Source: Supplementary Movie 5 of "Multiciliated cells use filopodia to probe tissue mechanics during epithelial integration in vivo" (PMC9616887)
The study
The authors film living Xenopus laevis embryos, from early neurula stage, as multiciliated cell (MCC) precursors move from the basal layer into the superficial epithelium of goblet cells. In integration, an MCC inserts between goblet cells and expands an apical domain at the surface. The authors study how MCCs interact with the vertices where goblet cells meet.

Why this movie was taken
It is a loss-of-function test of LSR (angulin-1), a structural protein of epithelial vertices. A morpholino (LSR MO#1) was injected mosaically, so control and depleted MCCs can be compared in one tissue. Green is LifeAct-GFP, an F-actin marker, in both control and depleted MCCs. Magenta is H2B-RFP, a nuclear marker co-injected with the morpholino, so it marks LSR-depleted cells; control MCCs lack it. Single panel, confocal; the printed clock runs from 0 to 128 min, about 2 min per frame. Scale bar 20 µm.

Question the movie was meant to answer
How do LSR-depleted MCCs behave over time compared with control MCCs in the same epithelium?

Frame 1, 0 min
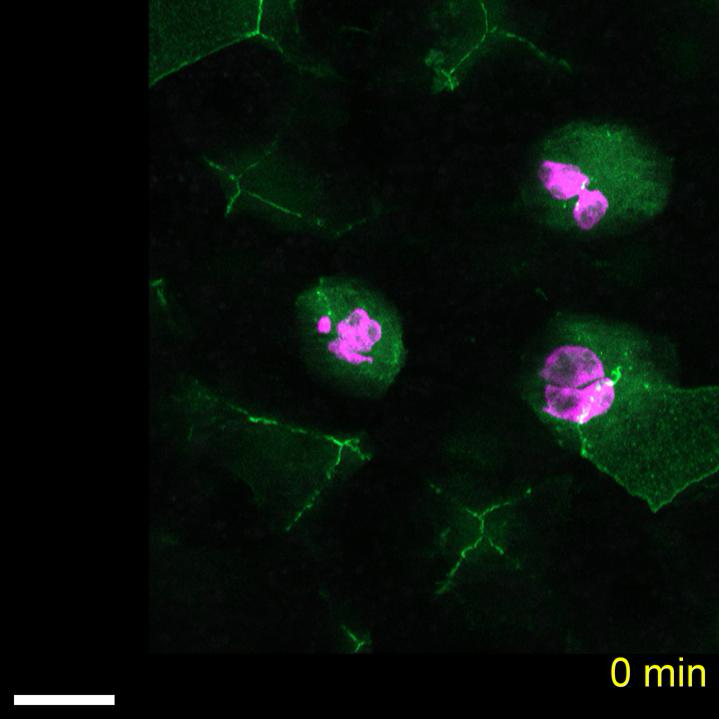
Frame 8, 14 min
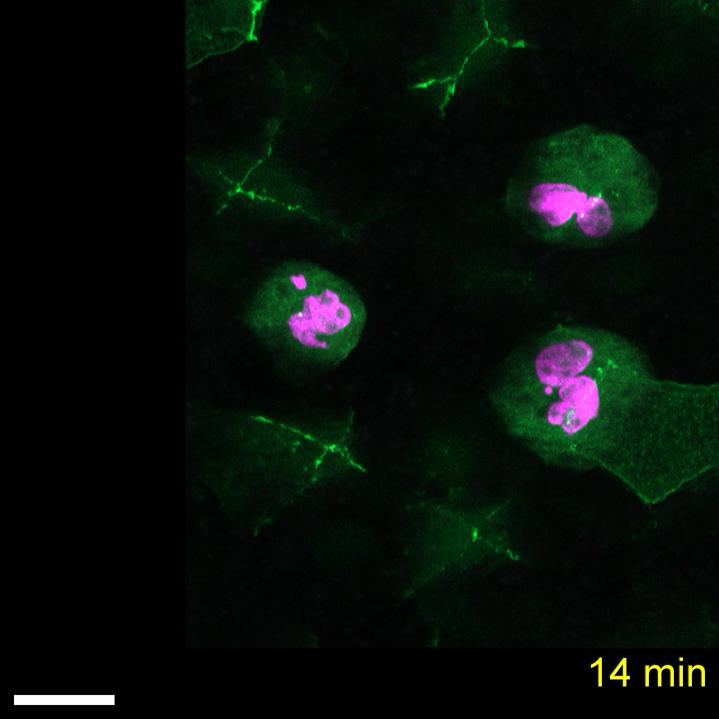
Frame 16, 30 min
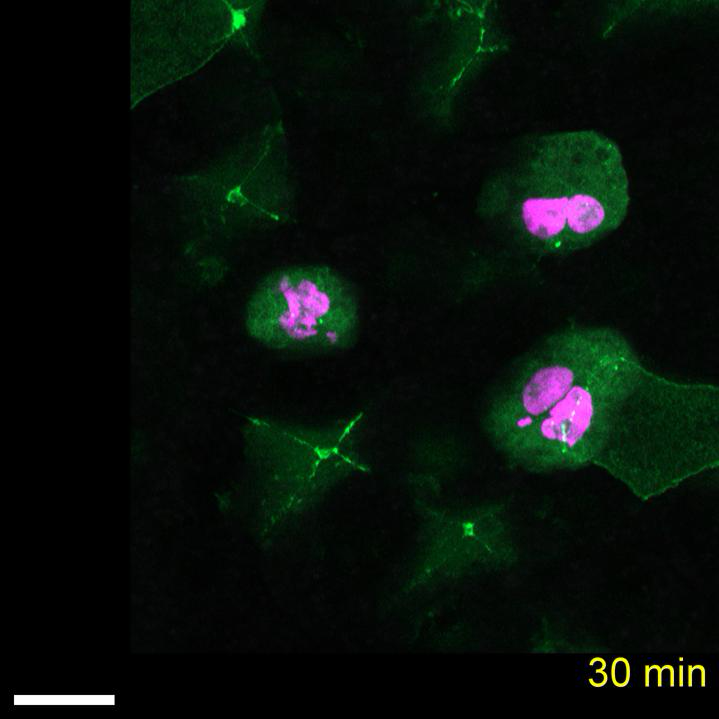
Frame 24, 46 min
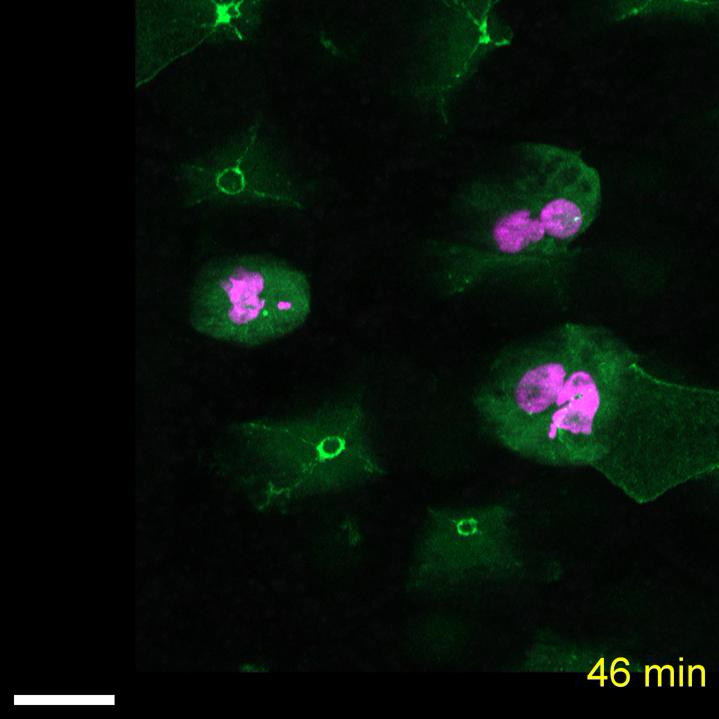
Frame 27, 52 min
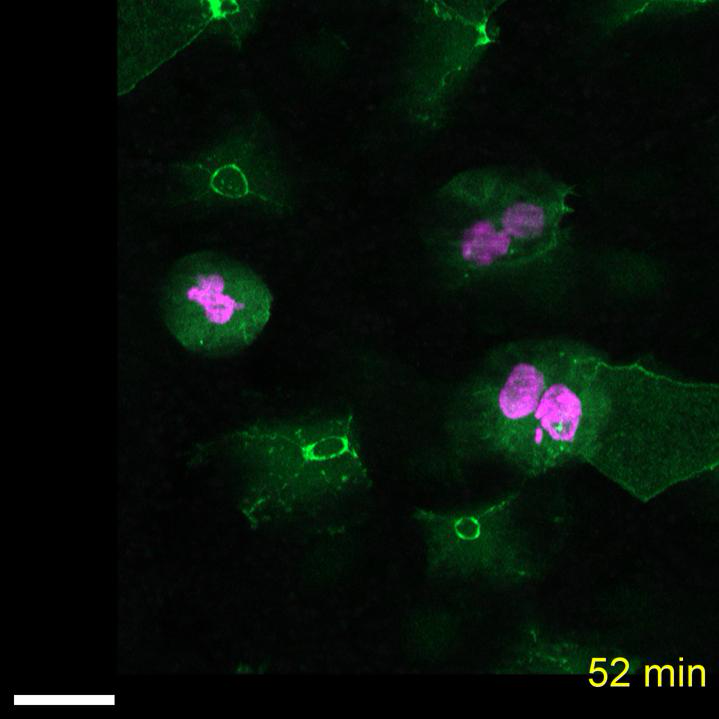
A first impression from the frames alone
A depleted MCC, which should be post-mitotic, carries mitosis-like chromatin for most of the movie. Seen: this cell stays round, and its H2B-RFP is dense, clumpy and irregular from the start, with a small detached piece and no smooth nuclear outline. It becomes bar- or plate-like around 64-80 min, ring-like at 120 min and two small patches at 124 min. By 128 min only two small LifeAct bodies remain. Established: MCCs leave the cell cycle as they differentiate, although other work shows they reuse mitotic regulators for centriole amplification. Inference: long mitotic arrest ending in catastrophe, or cell-cycle re-entry in a cell that cannot integrate, fits the sequence. Slow apoptosis with chromatin condensation is the main rival. My notes mentioned faulty mitosis only in passing.

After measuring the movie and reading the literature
Dying depleted cell had a misshapen nucleus beforehand
In one frog skin cell injected with an LSR morpholino, the nucleus is lumpy with a stray fragment from the first frame, and its chromatin later narrows to a ragged bar before the cell breaks up; this fits an old nuclear defect followed by cell death at least as well as a cell stuck in mitosis, and the movie cannot decide.

This is one cell in one movie, and the tests that would settle it (spindle, nuclear envelope, phospho-H3, caspase-3, control morpholino) are missing. The leftmost LSR-depleted cell does have abnormal chromatin, but it does not look mitotic for most of the film. For the first 24 minutes it holds a lumpy mass of rounded, dark-centred lobes and one detached fragment. Its area is steady at 82-92 µm2 and its shape is as rigid as the nuclei of the two neighbouring depleted cells (overlap 0.90 against 0.88 and 0.80). That resembles a multi-lobed nucleus with a micronucleus. From about 30 to 66 min the mass shrinks, its short axis halving from 10 to 5 µm, and it is a ragged bar at about 64-86 min. The cell then drifts in z, a partial ring returns near 116-120 min, and the cell breaks into two bodies between 124 and 126 min. No anaphase is seen.

My preferred reading, at about even odds, is a pre-existing nuclear defect followed by cell death. In this field 3 of 3 depleted cells have lobed or multiple nuclei, and the MO#1 epithelium in Supplementary Fig. 3e shows similar chromatin. That such nuclei come from failed division is established knowledge applied by inference. Evidence against me: the late shape change is no greater than in the top depleted cell, which did not fragment; H2B does not brighten; and two other printed MO#1 MCCs have one nucleus. A late, failing mitosis remains possible. MCC identity is the authors' assignment, since LifeAct also labels polygonal goblet-like cells here.

The source already prints this cell: Supplementary Fig. 3a marks it 'dies', and Methods score such cells as apoptosis and fragmentation. The retrieved passages do not discuss its chromatin. What remains is a caution about the reagent. Deaths are 3 of 22 with MO#1 and 0 of 22 with MO#2 (counts), a difference that is not significant, and the printed MO#2 nuclei look smooth. Cause is untested: MO#1 side effects, dose, injection damage or an LSR role in division are all open. LSR sits at midbody and centrosome in a cancer line (PMC8699113); morpholino side effects are documented in Xenopus, though without raised TUNEL (PMC5861998).

Next: H2B-RFP with control MO at the same dose, nuclei counted per cell for both morpholinos, LSR rescue, and live tubulin and envelope reporters.

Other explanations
1. Late mitotic entry of an already abnormal cell, then arrest and death (about 30%). For: lobes lost, 5 x 10-14 µm bar, partial ring at frames 59-61, round cell. Against: ragged bar, no anaphase, no rounding step (already compact at frame 1, circularity 0.82). Untested: spindle, envelope, phospho-H3.

2. Arrest in mitosis from frame 0, the first reader's version (about 8%). Against: dark-centred lobes, rigid for 24 min. Cytoplasmic H2B was the same in all three cells (about 10), but the test had no positive case and counts neither way.

3. Rotation or z movement making a lobed nucleus look like a bar (about 12%). For: late z drift, and the top cell's area and overlap change as much in the same frames. Against: shrinkage begins while the signal is still at full brightness, spiky outline, then fragmentation.

4. Not an MCC. LifeAct is also seen in large polygonal goblet-like cells, so the label here does not prove MCC identity; another basal cell type could divide normally. Cuts across the others; not testable.

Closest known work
Nearest: PMC9616887 (source; opened by keyword, figures viewed). Same cell, already scored as dying by apoptosis and fragmentation. Left as new: only the uncommented chromatin sequence in that one cell and the lobed nuclei in 3 of 3 depleted cells of the field.

PMC8699113 (opened, relevant passages): LSR at midbody and centrosomes in a human endometrial cancer line, with a suggested role in cytokinesis. Differs: localisation only in the passages read; no embryo.

PMC5861998 (opened, relevant passages): morpholinos, control ones included, cause immune responses and mis-splicing in Xenopus tropicalis. Against using it to explain the death: TUNEL was not raised by MOs there.

PMC8656038 (abstract only): mitotic catastrophe, death linked to delayed mitosis. PMC10482390 (abstract only): normal MCC loss by extrusion, later stage. My searches returned no report of multinucleation in LSR-depleted Xenopus cells.

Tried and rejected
H2B brightness as a condensation measure (saturation, z drift). Cytoplasmic H2B as an envelope-breakdown test: equal in three cells, no positive control. Green over chromatin as an envelope test: confounded by saturated overlap. Shape-overlap as proof that the late change is special: it failed, since the top cell scores the same. Whole-cell areas after frame 42: the mask merges with neighbours (solidity about 0.8). Movie 15 as an H2B-injection control: other perturbation, one cell, and myosin inhibition can itself affect division. MO#1 versus MO#2 deaths as evidence of side effects: 3 of 22 versus 0 of 22, two-sided Fisher p about 0.23 by hand from the printed counts, not significant.

